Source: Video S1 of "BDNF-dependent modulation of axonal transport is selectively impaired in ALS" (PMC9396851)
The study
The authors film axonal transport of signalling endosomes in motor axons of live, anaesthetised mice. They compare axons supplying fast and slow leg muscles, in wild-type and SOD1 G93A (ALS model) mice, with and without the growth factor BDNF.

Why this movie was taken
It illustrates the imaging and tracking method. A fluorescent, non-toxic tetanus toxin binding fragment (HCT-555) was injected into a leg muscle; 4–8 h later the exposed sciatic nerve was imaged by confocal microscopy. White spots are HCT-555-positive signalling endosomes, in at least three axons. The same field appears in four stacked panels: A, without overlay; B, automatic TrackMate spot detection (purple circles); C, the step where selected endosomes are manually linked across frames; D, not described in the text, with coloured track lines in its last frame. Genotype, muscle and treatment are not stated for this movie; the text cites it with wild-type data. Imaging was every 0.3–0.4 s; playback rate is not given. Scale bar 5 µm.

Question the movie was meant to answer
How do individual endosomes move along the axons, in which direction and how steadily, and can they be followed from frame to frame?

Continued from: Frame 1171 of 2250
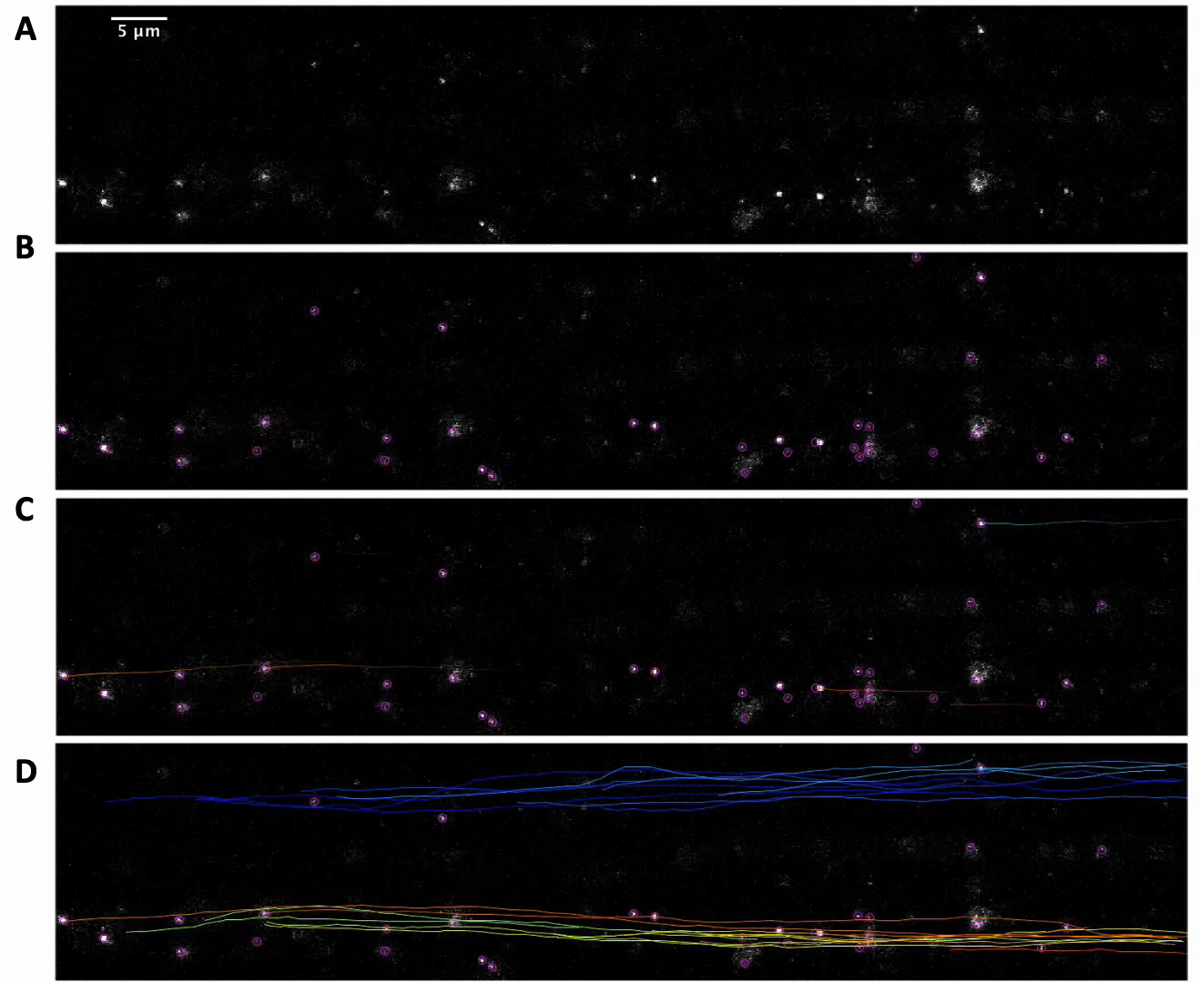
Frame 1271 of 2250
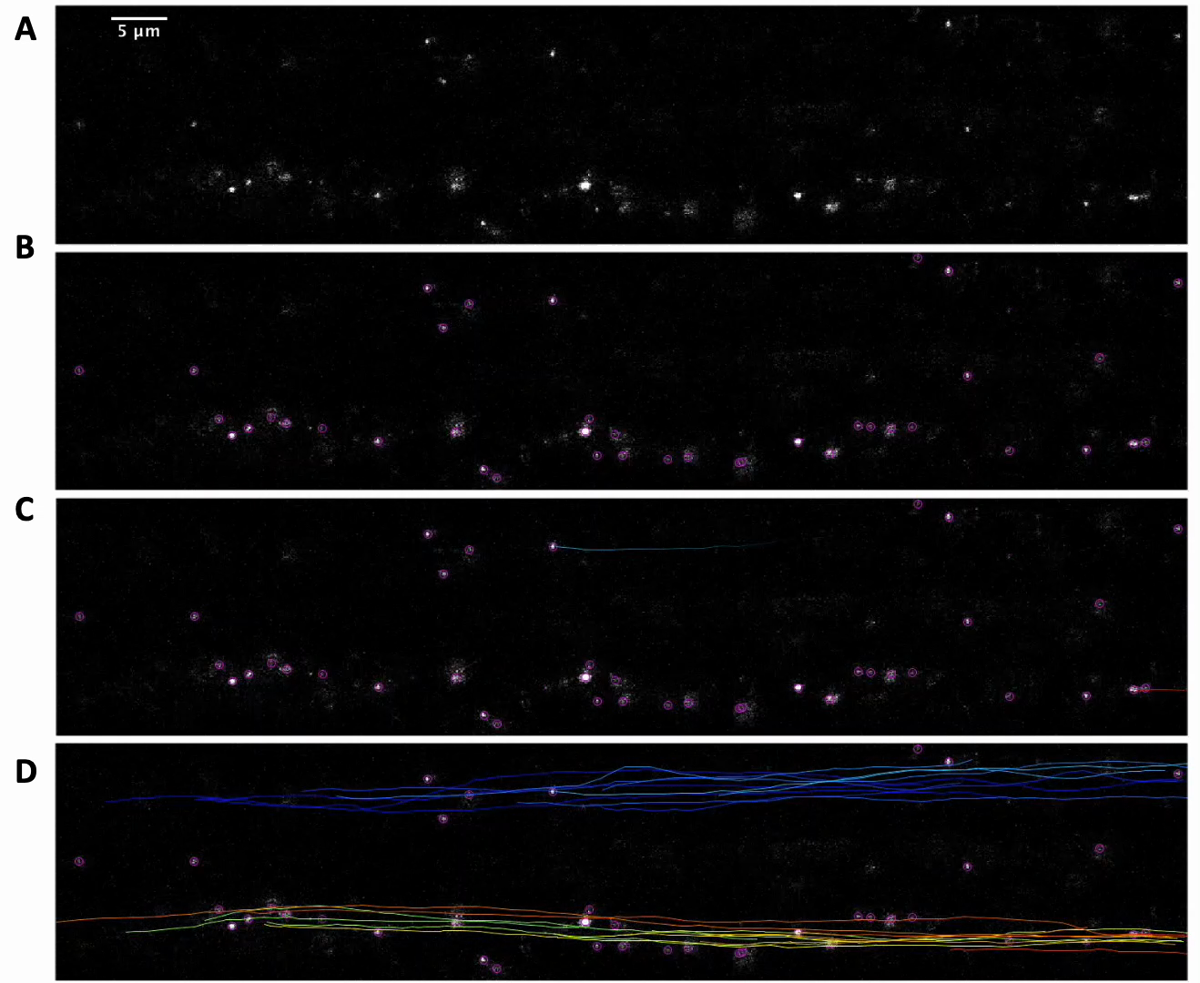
Signalling endosomes are passing a parked cargo, so the lower-band halt is not a complete roadblock. The linked endosome creeps 1–2 µm, then stays within measurement error of one spot for the rest of the interval. Meanwhile a bright body, probably one large endosome or a cluster, runs about 35 µm at 5–7 µm per sampled step and passes almost over it without slowing. The parked endosome has probably lost productive motor engagement or become tethered, while the other cargo uses a different microtubule or an overlapping axon. Its companion cannot be followed confidently, so a shared cause for their pause remains unproven.

The upper-band endosome that had slowed recovers, covering about 38 µm at 5–7 µm per step in the same direction. A later one slows from at least 4 to about 1 µm or less per step, within a few micrometres of where its predecessor slowed. That hints at a local feature such as microtubule ends, but two cases could be coincidence. Fresh cargo still enters from the presumed muscle side.

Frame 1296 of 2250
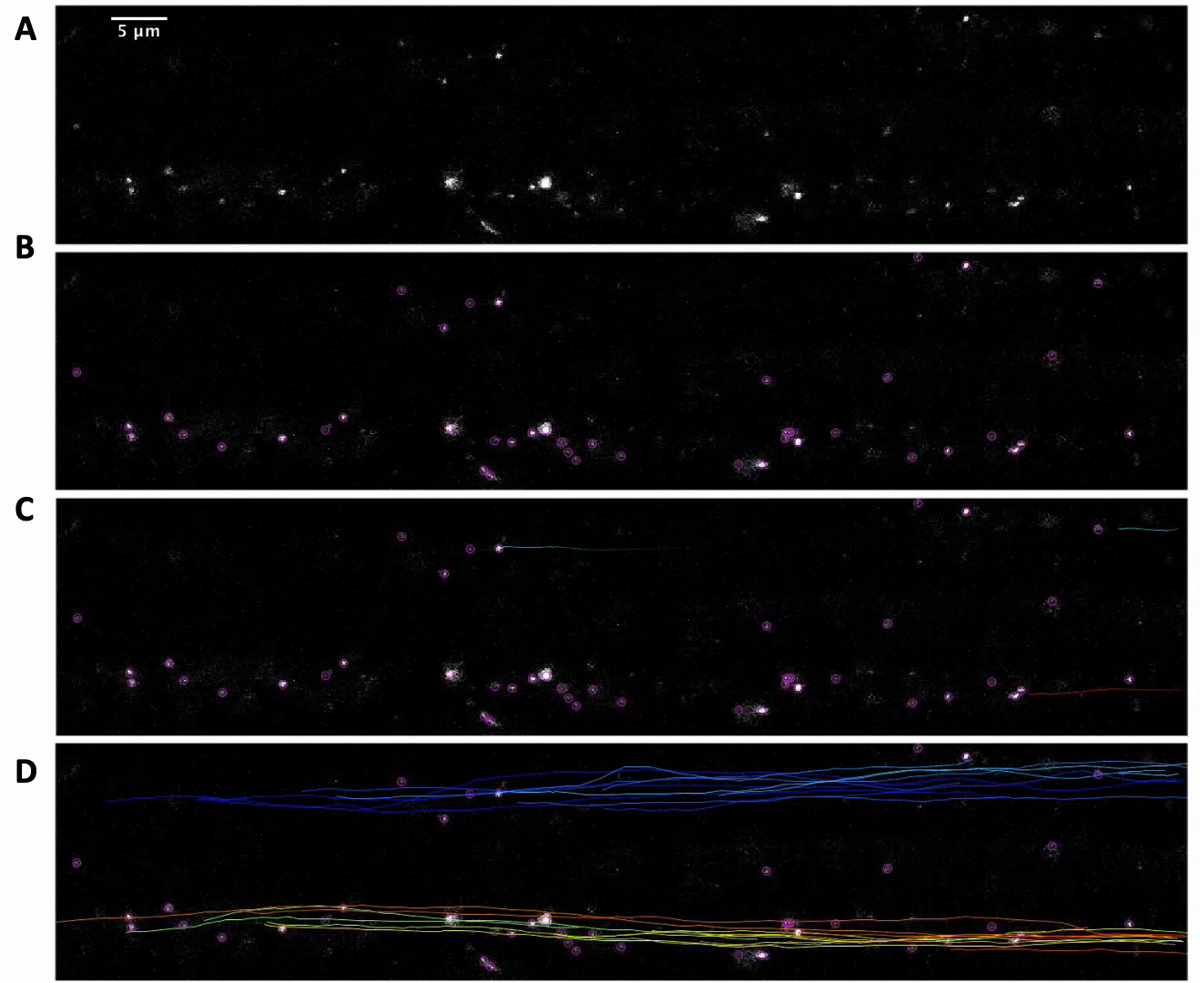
Signalling endosomes still run mainly toward the presumed cell body, but the slowed bright cargo near the edge of the upper band makes a short reversal. Within a few captured images it slips back about 1.5 µm, to where it had been sitting before its last small advance, and then holds there, shifted slightly sideways. The fixed spots stay put, so nerve drift is unlikely. Returning to the same place favours recoil on a tether after dynein let go; an opposing kinesin briefly winning is also possible, and neither motor is labelled.

Two earlier runners also stop. The linked upper-band endosome advances about 4 µm, then creeps by a few tenths. The bright body that overtook the parked cargo covers about 3 µm, then halts. Other cargo continues: the linked lower-band endosome goes about 10 µm with a partial slowdown, and middle-strip cargoes about 4–9 µm. These stops are therefore not a nerve-wide failure.

The parked lower-band endosome stays fixed as another bright cargo passes about 1 µm to its side, again suggesting a separate microtubule or overlapping axon.

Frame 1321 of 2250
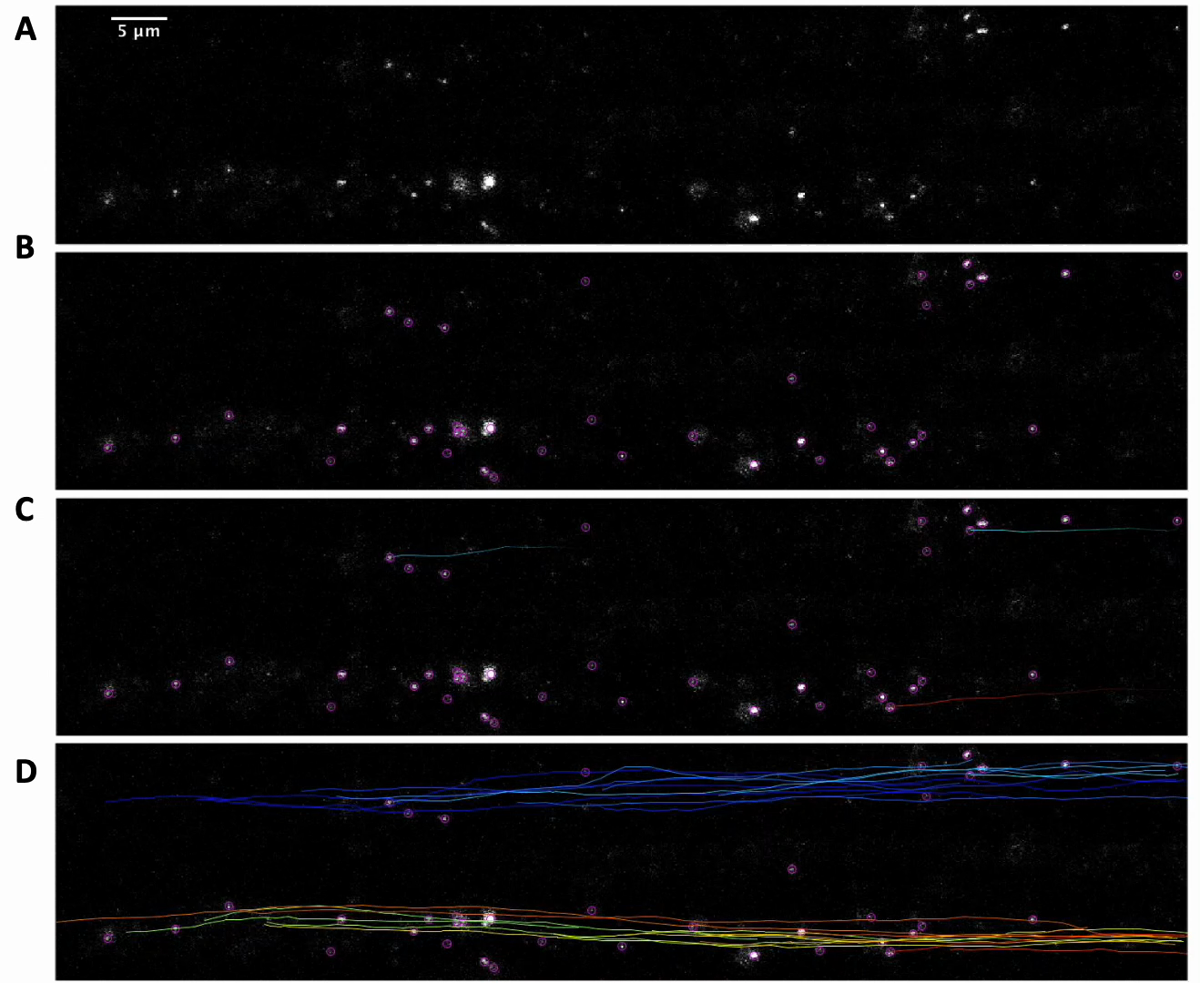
Two of the endosomes that had stopped now resume in their original direction, so those halts were pauses rather than a permanent loss of transport. The bright lower-band body holds still for roughly the first third of the interval, then advances about 5 µm in uneven steps. The linked upper-band endosome, previously creeping, covers about 10 µm with a brief faster stretch in the middle. Dynein probably re-engaged, or each cargo got past a local obstacle; neither is visible.

Other pauses last longer. The parked lower-band endosome does not advance, and the upper-band cargo that reversed neither recovers nor slips further. Its backward step therefore did not become sustained movement toward the muscle. A second linked upper-band endosome runs about 11 µm and draws level with it, nearly 2 µm to its side, so any block there is local.

The linked lower-band endosome also covers about 11 µm, and a middle-strip cargo about 8 µm, so transport in the other strips continues alongside these pauses.

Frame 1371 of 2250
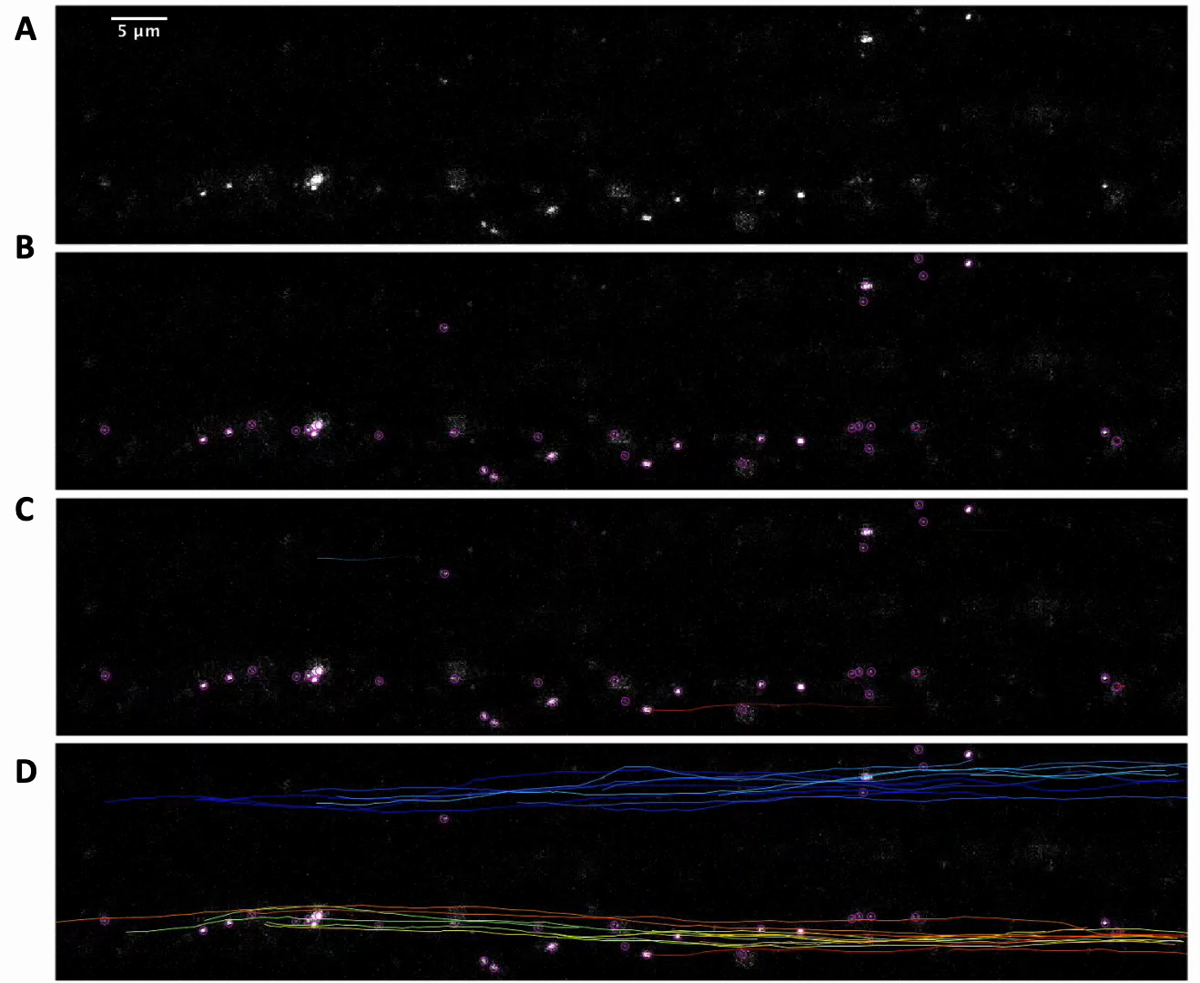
Signalling endosomes that had paused or slowed regain pace in the original direction, so stop-and-go transport still ends in net progress. The brightest lower-band body covers about 15 µm, taking 1–2 µm steps early and 3–4 µm steps later, and passes a hazy cargo that stays fixed. In the upper band, a bright endosome barely moves for the first third, then gradually speeds up. A follower appears to catch it, and the two leave close together, though their identities are uncertain at contact. Dynein may have re-engaged or recruited more active motors, but no motor is labelled.

The reversed upper-band endosome remains parked as that pair departs, again pointing to a local hold. One hazy lower-band cargo advances about 7 µm and then stalls, while the linked endosome beside it runs about 22 µm without a sampled halt.

Both upper-band links end: one endosome disappears after another 6 µm, probably through focus loss, and the other's fate is unclear. The fixed spots hold position.

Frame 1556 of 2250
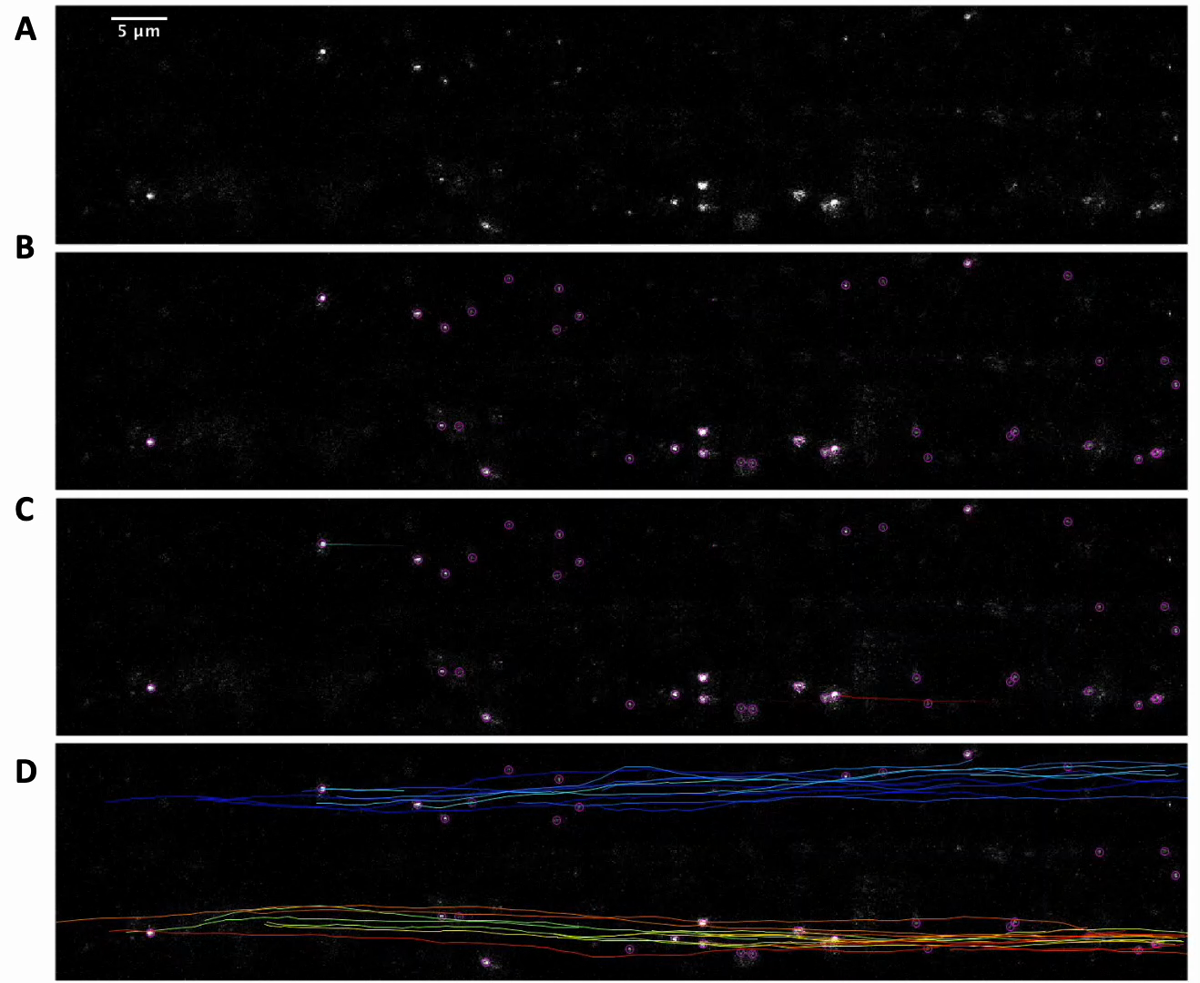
Signalling endosomes show two extremes here: an almost unbroken run and abrupt stops, all in the established direction. The linked lower-band endosome covers about 46 µm, broken by a hold of only a few captured images, and its link ends near the presumed cell-body end. Steady dynein pull along continuous microtubules would fit, though neither is labelled.

A newly linked upper-band endosome runs for about 29 µm, then halts about 2–3 µm past the faint fixed spot. A local obstacle or tether could explain the stop, but motor detachment there by chance is equally possible. Another linked cargo runs about 7–8 µm onward from roughly beside it, about 1 µm to the side, so the upper band is not blocked there; it too then stops and is still halted now.

Fresh cargo keeps arriving from the presumed muscle side, bringing several bright endosomes into the lower band. One newly linked there advances unevenly, holding for several images before picking up. The bright fixed spots hold position, so these differences belong to the cargoes.

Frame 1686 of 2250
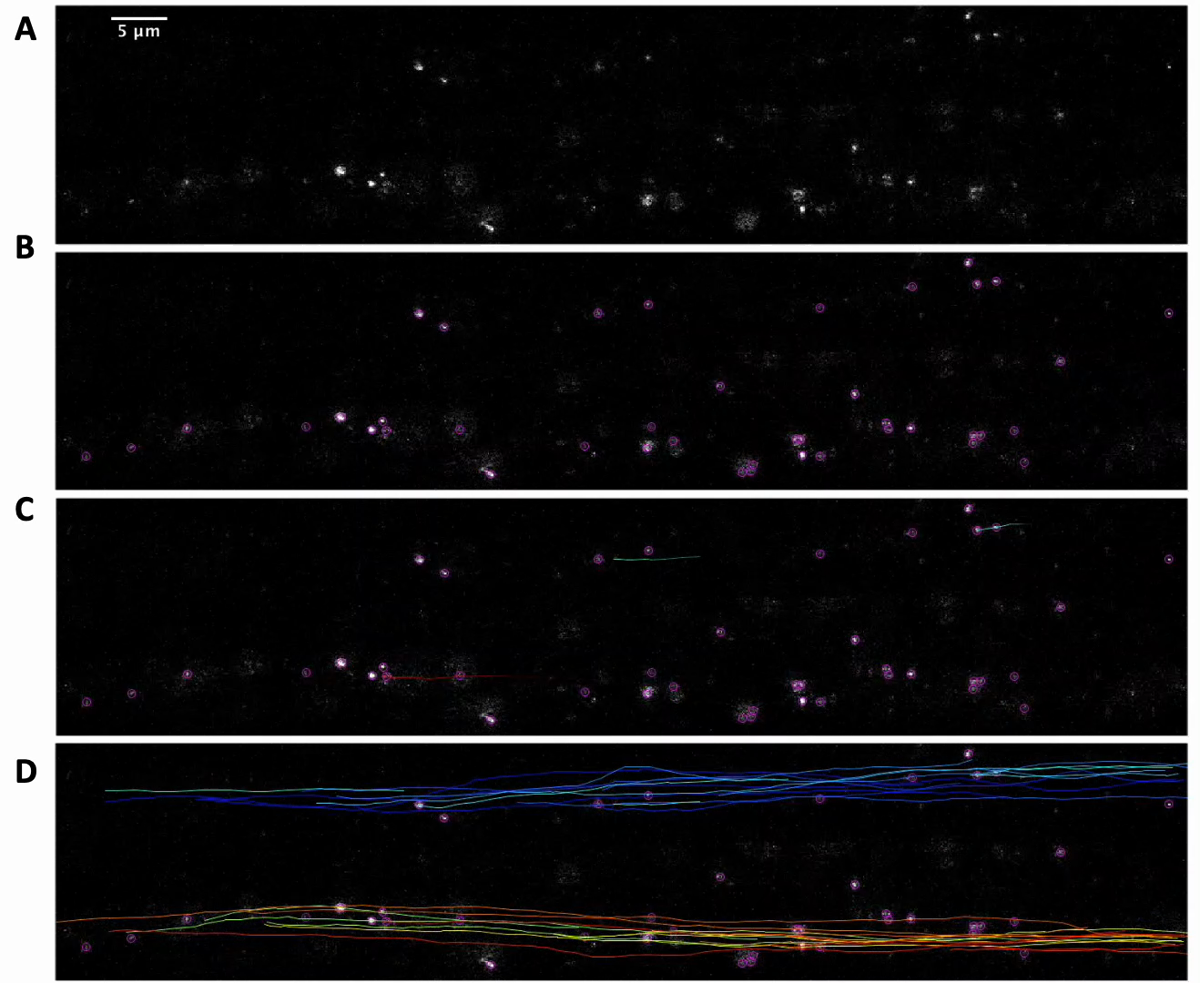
Signalling endosomes keep alternating between runs and pauses while crowded lower-band traffic continues toward the presumed cell-body end. The linked lower-band endosome covers about 40 µm: it advances 8 µm, slows to about 2, then resumes 8–9 µm per sampled step before easing again. On the way it passes close beside a bright cargo that stays parked throughout, so even dense traffic leaves a way through, probably on other microtubules.

In the upper band, the endosome that halted just past the faint fixed spot remains stopped. The one ahead of it nearly pauses, then runs about 18 µm before its link ends, so its hold was temporary; dynein re-engagement could explain this, though motors are unlabelled.

Near the muscle side, a newly linked upper-band cargo slows from about 6 to 1–3 µm per step. A follower closes in on it and then slows too, hinting at a shared obstacle, although their identities are uncertain where they nearly meet. A middle-strip cargo meanwhile advances fairly evenly, by about 5–6 µm per step.

